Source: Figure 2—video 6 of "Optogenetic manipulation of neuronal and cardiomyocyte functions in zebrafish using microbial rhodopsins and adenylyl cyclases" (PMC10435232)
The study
The authors express light-sensitive proteins from microbes in zebrafish larvae, in hindbrain reticulospinal V2a neurons (previously reported to drive locomotion) or in heart muscle cells, shine light on them, and compare what each tool does.

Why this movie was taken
It is one of a set testing different channelrhodopsins in V2a neurons. This 3-day-old larva, Tg(vsx2:GAL4FF);Tg(UAS-hsp70l:ChrimsonR-tdTomato, myl7:mCherry), carries ChrimsonR, a light-gated cation channel used as a comparison tool. The larva is embedded in agarose with the tail cut free. The hindbrain (area 0.30 x 0.34 mm) receives 520 nm light at 0.4 mW/mm² for 100 ms; a green circle is added to mark when the light is on. Single panel, grey infrared view from a camera recording at 67 fps; no fluorescence is shown. The printed clock runs from about -2.0 s to 3.9 s; in the matching traces, light starts at time 0. No scale bar.

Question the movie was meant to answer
Does the tail move or not around the light pulse, and if so, when, how far and for how long?

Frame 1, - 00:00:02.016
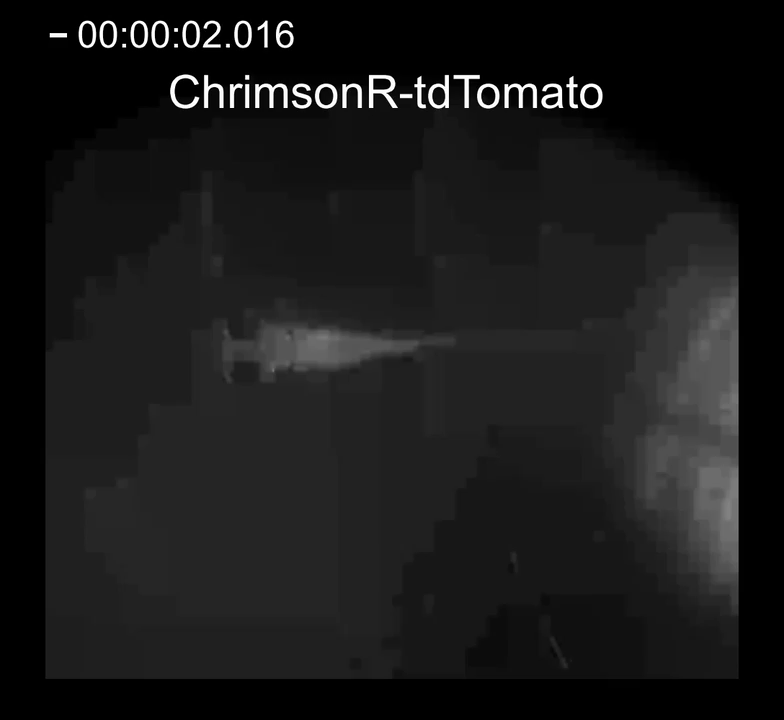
This 3-day-old larva carries a descending motor circuit: reticulospinal V2a neurons in the hindbrain, their axons running down the spinal cord, the spinal networks and motor neurons, and the trunk muscle on each side. In other zebrafish work, V2a neurons are excitatory (glutamatergic) cells that help start and sustain swimming, while spinal circuits, including commissural inhibition, make left and right muscle contract alternately so that bends travel tailward.

Here the vsx2 driver puts ChrimsonR into V2a neurons. When it absorbs light the channel opens and lets cations in, which should depolarise the cells and make them fire. ChrimsonR is most sensitive to longer wavelengths, but its broad spectrum includes 520 nm. The 100 ms hindbrain pulse therefore asks whether driving these neurons is enough to produce tail movement, and whether movement outlasts the light. The tail, cut free of the agarose, is the readout; neuronal firing is not recorded.

About 2 s before the pulse, the larva holds a resting posture: its trunk tapers from the broad head into a nearly straight, faint tail with no evident bend, and no light marker is present. That fits a motor system not driving a swim, although one frame cannot exclude slight movement.

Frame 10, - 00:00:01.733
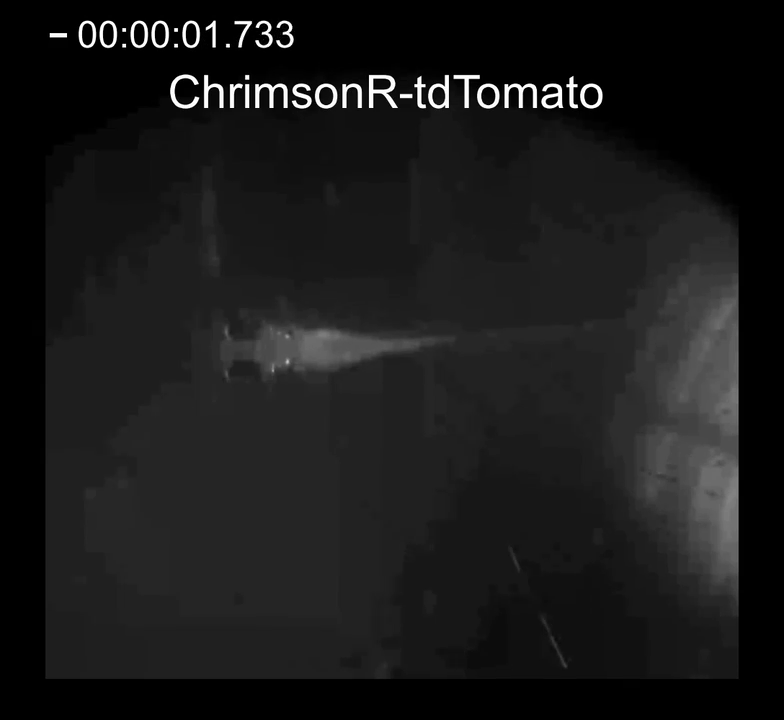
The larva stays at rest over this 0.28 s, well before the light pulse, with no sign that its spinal circuits are driving a swim. The trunk and free tail hold one nearly straight line, and neither a bend to one side nor an alternating left-right sweep appears. The tail's faint outline becomes clearer and looks slightly more slanted, but stationary background sharpens at the same time, so this is the video compression resolving, not slow muscle contraction.

Larval zebrafish at this age generally swim in short bouts separated by pauses, with tail beats lasting tens of milliseconds. A sustained bout here should therefore have put the tail in different positions from frame to frame. The stillness strengthens the earlier reading of a quiet motor output and begins a baseline for judging any response to light. It does not show that the V2a neurons are silent, since they could fire below the level needed to recruit muscle.

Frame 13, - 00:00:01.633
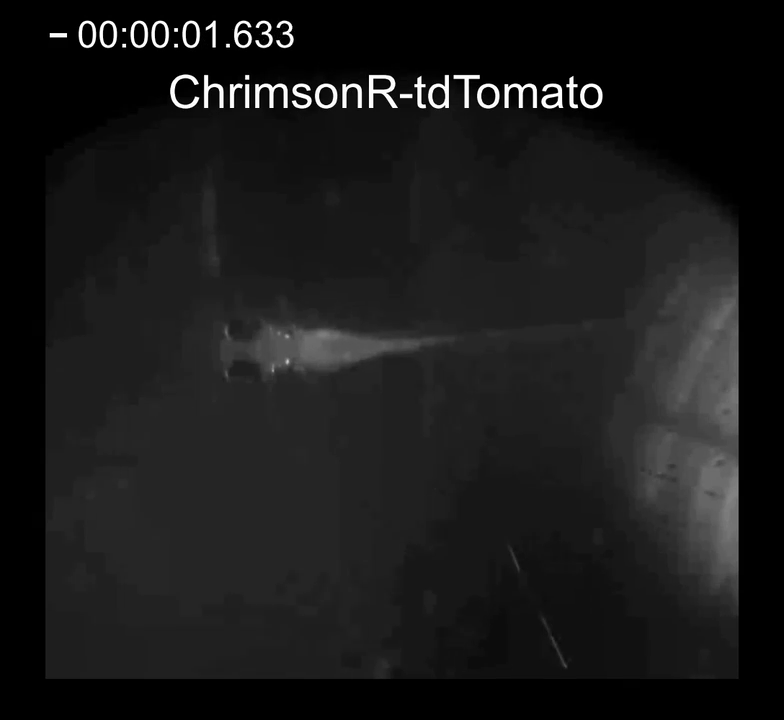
The larva's motor system stays quiet for another 0.1 s, still about 1.6 s before the pulse. The trunk and free tail keep the same nearly straight line at every step of roughly 33 ms, with no bend to either side. A single fast beat could fall between samples, but a swim bout of several beats would be unlikely to leave the tail in the same place each time.

The eyes look more sharply outlined, but they hold their position as the surrounding background is also redrawn, so this is compression rather than eye movement. The resting baseline simply lengthens, and nothing here yet tests ChrimsonR.

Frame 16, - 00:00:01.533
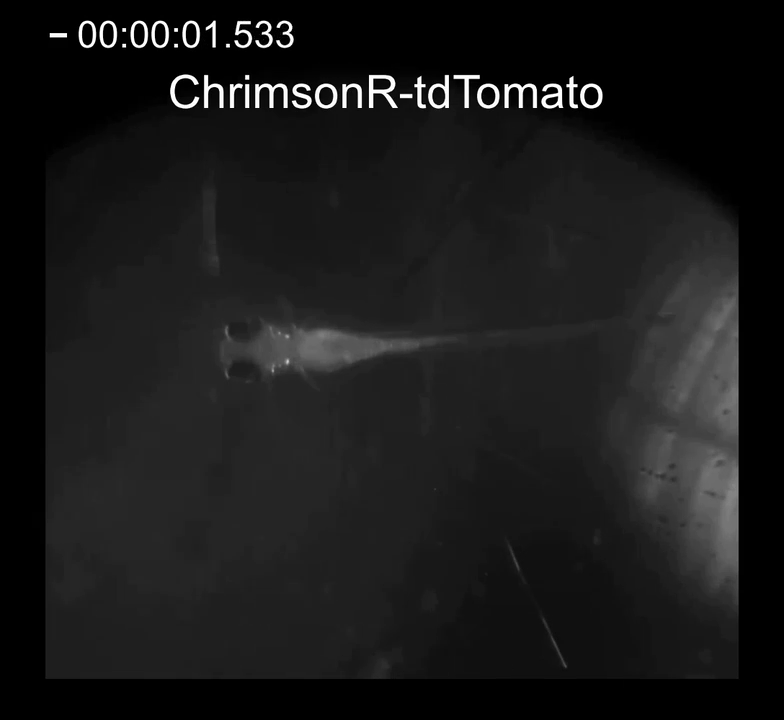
The larva is still at rest about 1.5 s before the pulse, and its spinal circuits show no sign of driving trunk muscle. The trunk and free tail keep the same nearly straight line through this 0.1 s, and the tail looks longer only because its faint far part is now resolved.

A thin process, probably a pectoral fin, now shows angled out from the body just behind the head. It appears as the whole background sharpens in one step, so it was most likely there already and hidden by compression; a fin stroke cannot be strictly excluded, but this is not good evidence for one. In other larval zebrafish work, pectoral fins beat alternately with the trunk during slow swimming, so they could offer a second, weaker readout of motor activity. The tail remains the clearer one, and its baseline before ChrimsonR activation is unchanged.

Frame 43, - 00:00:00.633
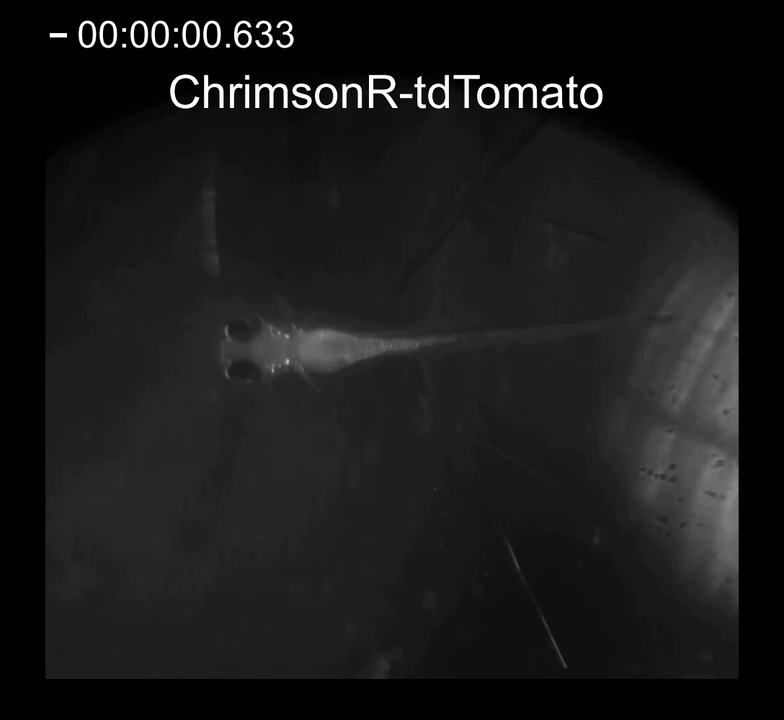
The larva's locomotor circuit gives no visible output for another 0.9 s, leaving it at rest about 0.6 s before the pulse. The trunk and free tail keep the same nearly straight line at each sampled moment, about 0.13-0.17 s apart. A brief flick that returned to rest between samples could be missed, but prolonged swimming is unlikely.

The probable pectoral fin also stays at the same angle beside the trunk, which supports the earlier view that it was revealed by compression rather than by a stroke.

This stillness also serves as a control for the viewing light. ChrimsonR is red-shifted, so stray activation by the imaging light is a fair concern, but its sensitivity is known to fall off steeply toward the infrared. Whatever current the infrared light may evoke in the V2a neurons, it is not producing sustained swimming here. Movement starting soon after the 520 nm pulse would therefore be easier to attribute to that light, although a spontaneous bout could still coincide with it.

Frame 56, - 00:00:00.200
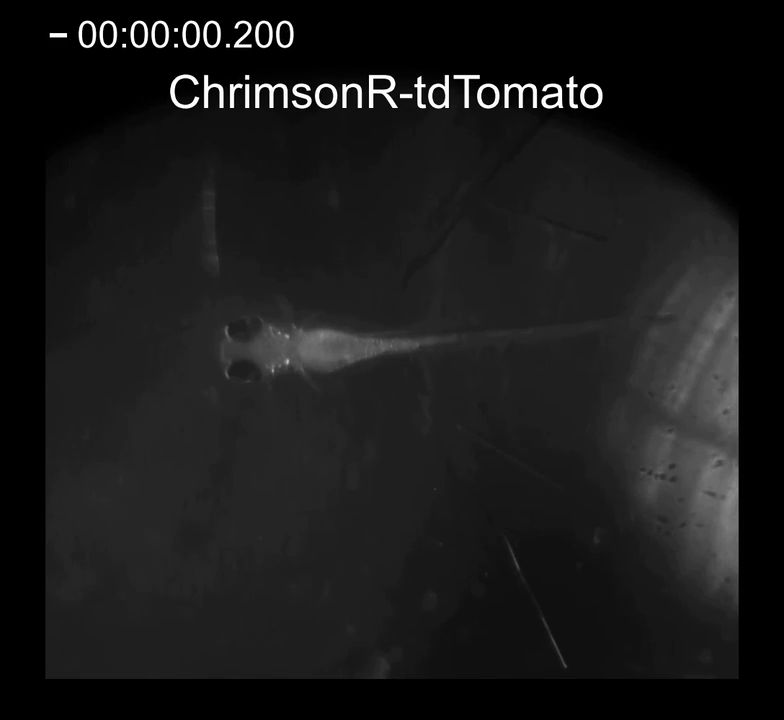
The larva's locomotor circuit still gives no visible output, and the animal reaches 0.2 s before the pulse at rest. The trunk and free tail hold the same nearly straight line at moments about 0.07-0.10 s apart, the probable pectoral fin keeps its angle, and no light marker is present.

The quiet baseline now covers about 1.8 s, though a single brief flick between samples could still be missed. It matters most this close to the pulse: no bout is visibly under way that could carry over into the light period and pass for a ChrimsonR response. The resting posture also gives a straight reference against which the side and size of any later bend can be judged. Whether the V2a neurons are silent or firing too weakly to recruit trunk muscle remains unknown.

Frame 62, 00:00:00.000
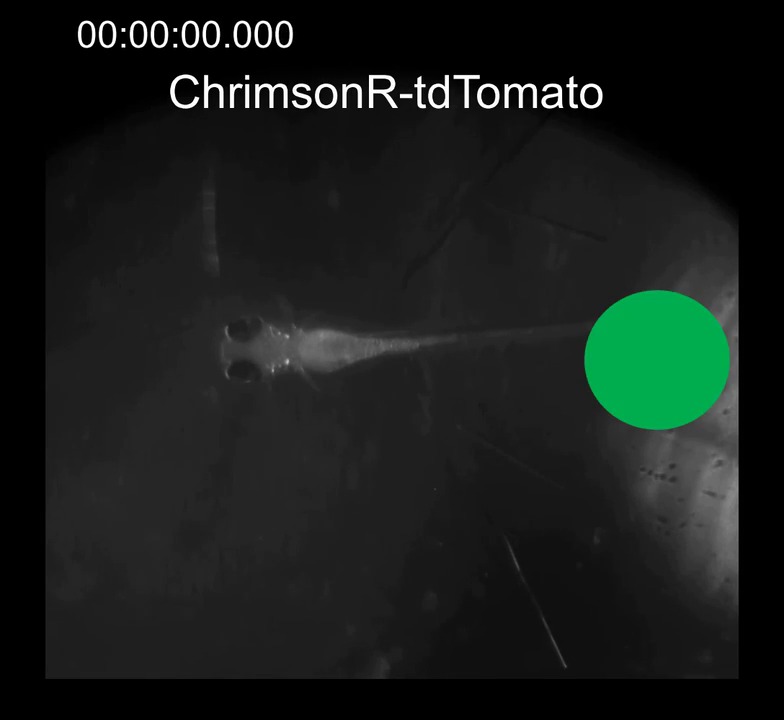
The 520 nm pulse now begins on the hindbrain, so ChrimsonR in the V2a neurons should be starting to open, but the larva's muscles have not visibly responded. The trunk and the visible part of the tail keep their resting line up to the moment the light marker appears. The marker shows timing only; it lies over the tail's end, away from the illuminated hindbrain, and hides any small movement of the tip.

Stillness at onset does not yet mean that ChrimsonR has failed. Channels of this type open within milliseconds, but cation entry must then bring the V2a neurons to threshold, their spikes must travel down the spinal cord and recruit motor neurons, and muscle must contract and bend the body. That chain probably takes at least several milliseconds, and longer if the depolarisation builds slowly.

The last 0.2 s of baseline, seen about every 33 ms, shows no bend, so no visible bout was under way when the light arrived.

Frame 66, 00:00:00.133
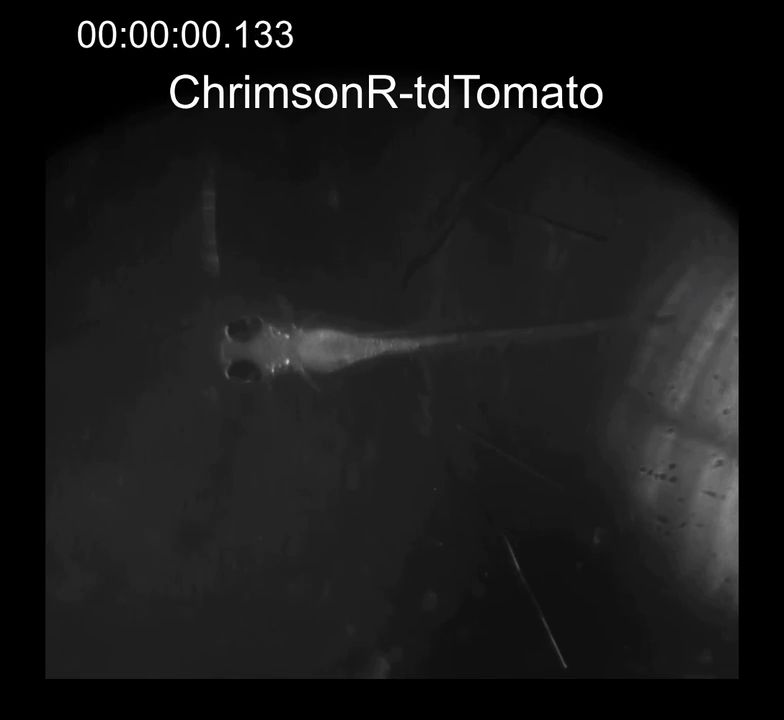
The 520 nm pulse has come and gone without the larva's spinal circuits producing a visible swim. Throughout the light the trunk and exposed tail keep their resting line, and once the marker disappears the tail tip lies along that line too. A small tip movement that returned to rest under the marker could be missed.

Conduction and muscle contraction alone no longer explain the stillness, since 0.13 s leaves ample time for spikes to reach muscle. In a similar assay, V2a neurons driven by the channelrhodopsin ChRWR moved the tail after about 0.06 s (PMC10435233). Here the V2a neurons are probably below threshold, firing too few or too weakly to recruit motor neurons yet, or still building up excitation in the network. Modest light at a wavelength short of Chrimson's peak (about 590 nm), or low expression, could each weaken the drive; this movie cannot separate them.

In cultured cells ChrimsonR closes with a time constant of about 12 ms (PMC5931537), so its direct drive should now be fading. A late bout remains possible if the network was primed.

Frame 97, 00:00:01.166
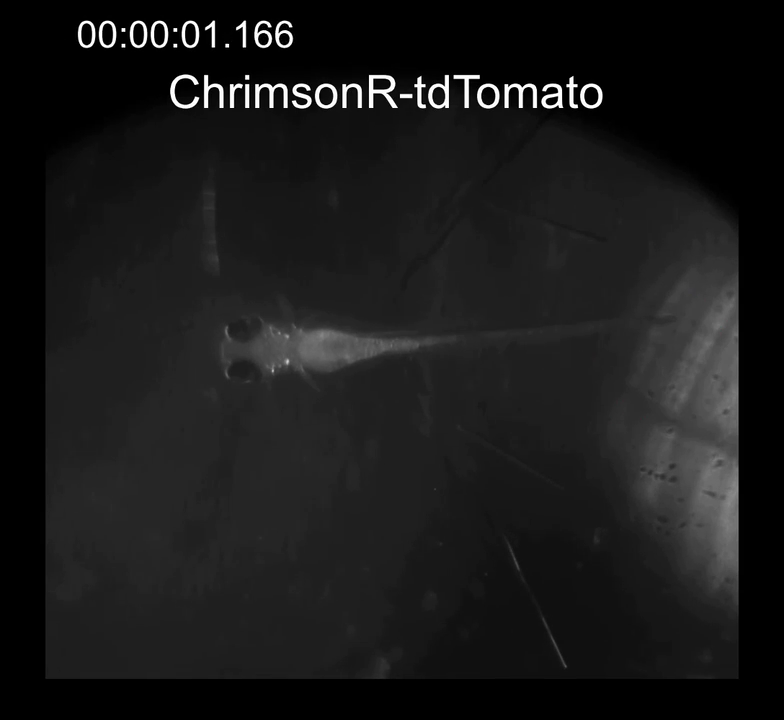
The larva's spinal circuits now produce one swim-like bout, which begins after the light has ended. The tail is still at rest at 0.20 s; at 0.23 s its tip is deflected to one side, and it stays on that side in every frame to 0.43 s. From 0.47 s the far tail swings to the opposite side, reaching roughly a tenth of body length from its resting line, and by 0.77 s it is back on the first side. The movement then shrinks, and the tail is essentially at rest from 0.93-0.97 s. The bout therefore lasts about 0.7 s, starts small and grows, as if muscle were recruited progressively.

The mid-tail and tip lie on opposite sides of the resting line at 0.67 and 0.77 s, which fits bends travelling tailward through alternating left and right contraction. The tail also smears at some moments, so it moves appreciably within single exposures. Larvae beat at about 15-80 Hz (PMC10545542), too fast for these images to give the beat rate. The head stays fixed and the pectoral fins hold their angle, though the agarose may restrain them.

ChrimsonR should have closed more than 50 ms before movement appeared, so excitation lingering in hindbrain and spinal networks probably started and sustained the bout. A visual response to the light or a spontaneous bout is also possible; in a similar assay, sibling larvae without a rhodopsin moved in about 9-35% of trials, depending on the stimulus (PMC10435233).

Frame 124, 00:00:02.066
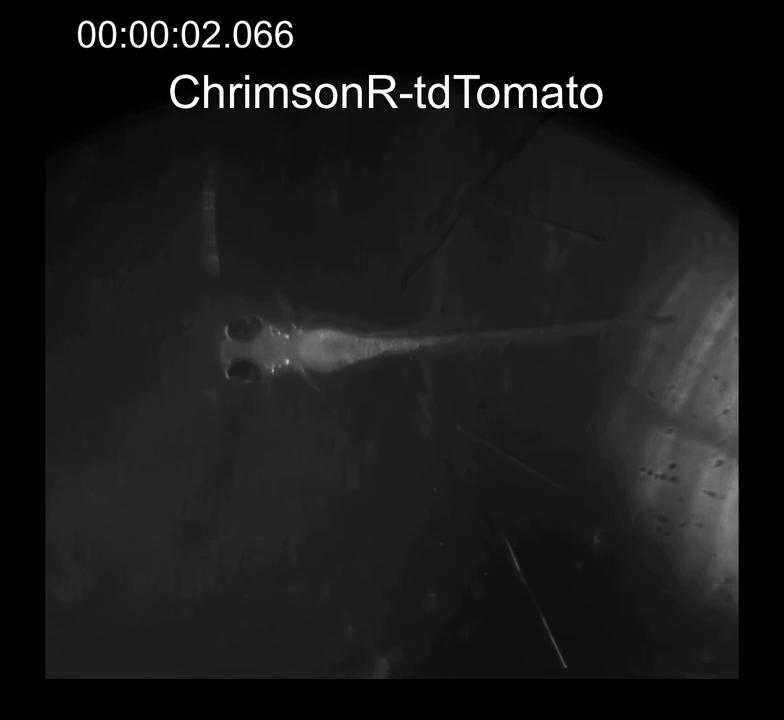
The larva's locomotor circuit has fallen quiet again, so the response is a single bout that stopped on its own. From 1.17 to 2.07 s the trunk and free tail keep the same resting line in every frame, and the pectoral fins hold their angle.

The movement lasted about 0.7 s, against a 100 ms pulse. That is close to the mean of 0.68 s reported for bouts evoked by another channelrhodopsin, ChRWR, in these neurons (PMC10435233). ChrimsonR should have closed long before, so the spinal and hindbrain network probably carried the rhythm for a while and then let it lapse as excitation decayed and inhibition or adaptation took over; none of these is measured here. The return to the original posture shows no lasting one-sided contraction. A brief bout followed by a pause is also how larvae swim spontaneously, so the quiet does not settle what triggered it.

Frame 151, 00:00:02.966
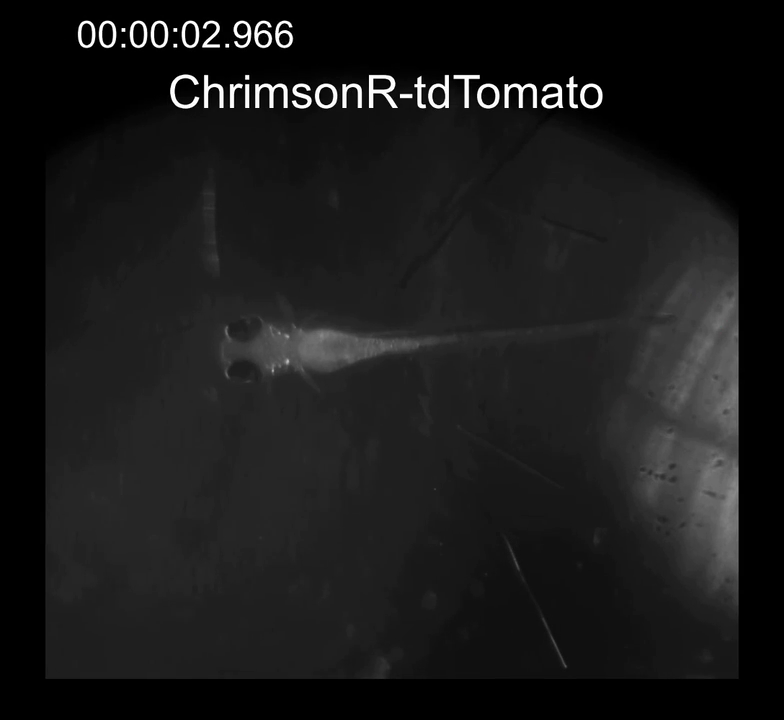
The larva's locomotor circuit stays quiet for another 0.9 s, with no second bout. The trunk and free tail keep their resting line in every frame, and the eyes and pectoral fins hold their positions.

The visible calm after the bout now lasts about 2 s, so whatever excitation carried the tail beats has not re-ignited the spinal rhythm. That fits a channel that closes soon after the light ends and leaves no lasting drive on the V2a neurons strong enough to recruit muscle, although their membrane potential is not measured.

With a quiet stretch of similar length before the pulse, the only visible bout in about 5 s began within 0.23 s of light onset. This timing modestly favours a light-triggered response over a chance spontaneous bout, but one trial cannot separate ChrimsonR activation from a visual reaction to the light.

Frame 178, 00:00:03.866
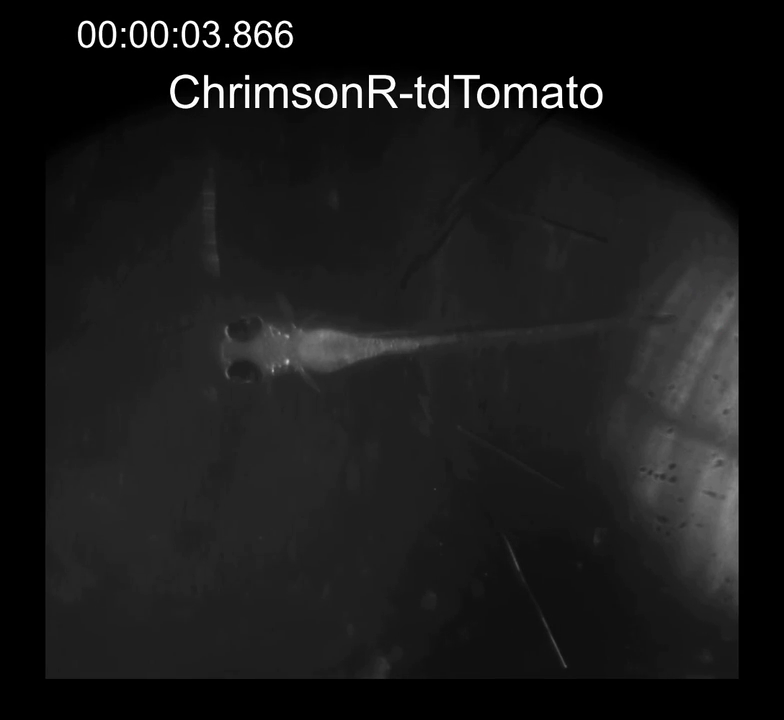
The larva's locomotor circuit stays silent at the level of muscle to the end of the recording. From 2.97 to 3.87 s the trunk and free tail keep their resting line in every frame, and the eyes and pectoral fins do not shift.

The calm after the bout now spans about 2.9 s, longer than the roughly 2 s baseline before the pulse. The network kept moving the tail for several hundred milliseconds after the light but produced no repeated bouts, which fits a fast-closing channel such as ChrimsonR and a spinal network that returns to rest once its excitation lapses.

For this trial, the tail does move: one bout with bends to both sides, starting 0.20-0.23 s after light onset, lasting about 0.7 s and reaching roughly a tenth of body length at the tip. V2a activation is a plausible cause, but a visual reaction to the light or a coincidental spontaneous bout remains possible without repeated trials and larvae lacking ChrimsonR.

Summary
Reticulospinal V2a neurons in the hindbrain send axons down the spinal cord and, in other zebrafish work, excite the circuits that drive alternating left and right trunk muscle. Here they carry ChrimsonR, whose opening in light should depolarise them. From -2.0 s to 0 the larva rests, its trunk and free tail in one nearly straight line. The exposed tail stays still during the 100 ms pulse, and the whole tail is still at rest at 0.20 s. A single swim-like bout follows: the tip bends to one side from 0.23 to 0.43 s, the far tail swings to the other side from 0.47 s, and by 0.77 s it is back on the first side, with signs of bends travelling tailward. The tail is essentially at rest from 0.93-0.97 s and stays quiet to the end. ChrimsonR should have closed before the bout began, so hindbrain and spinal networks probably carried the rhythm. No neuronal firing was recorded.

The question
Yes, the tail moves, once, after the light. Movement starts 0.20-0.23 s after light onset and ends at about 0.93 s, so it lasts about 0.7 s. The tip swings to both sides, at most roughly a tenth of body length from its resting line; this is approximate because the moving tip is blurred against a bright background. Rest at 0.20 s, the bends from 0.23 to 0.90 s and rest from 0.97 s show this. The movie answers when and for how long, and roughly how far. The marker hides the tail tip during light, beat rate cannot be resolved, and the cause is not established by one trial.

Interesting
1. The bout begins about 0.1 s after the pulse ends. In the companion movies, larvae carrying CrChR2[T159C] or CoChR already bend strongly during the light, within about 0.07 s, so this motor pathway can respond much faster. ChrimsonR may drive the V2a neurons only weakly at 520 nm, so excitation builds slowly, or the larva may be seeing the light. In the GtCCR4-3.0 movie a 520 nm pulse was followed by no movement for about 2 s, so such light does not always evoke a prompt visual reaction. I am sure of the delay, unsure of its cause. Test with repeated pulses at 520 and 590 nm in larvae with and without ChrimsonR, plus motor nerve recordings.

2. The bout starts with a small, one-sided tip deflection and then grows into larger bends to both sides, far smaller than the CoChR larva's. This resembles gradual recruitment of a swim more than an escape's large first bend. The pectoral fins do not visibly beat, but the agarose may hold them, so they cannot tell slow from fast swimming. I am fairly sure of the growth and moderately sure of the comparison. Test by tracking tail curvature at several hundred frames per second, and by lighting one side of the hindbrain.

3. The bout stops by itself and none follows for about 2.9 s. The spinal network may lose excitation or be actively inhibited. The ending is clear; the mechanism is a guess. Test by varying pulse length, imaging calcium in V2a neurons, and silencing inhibitory neurons.

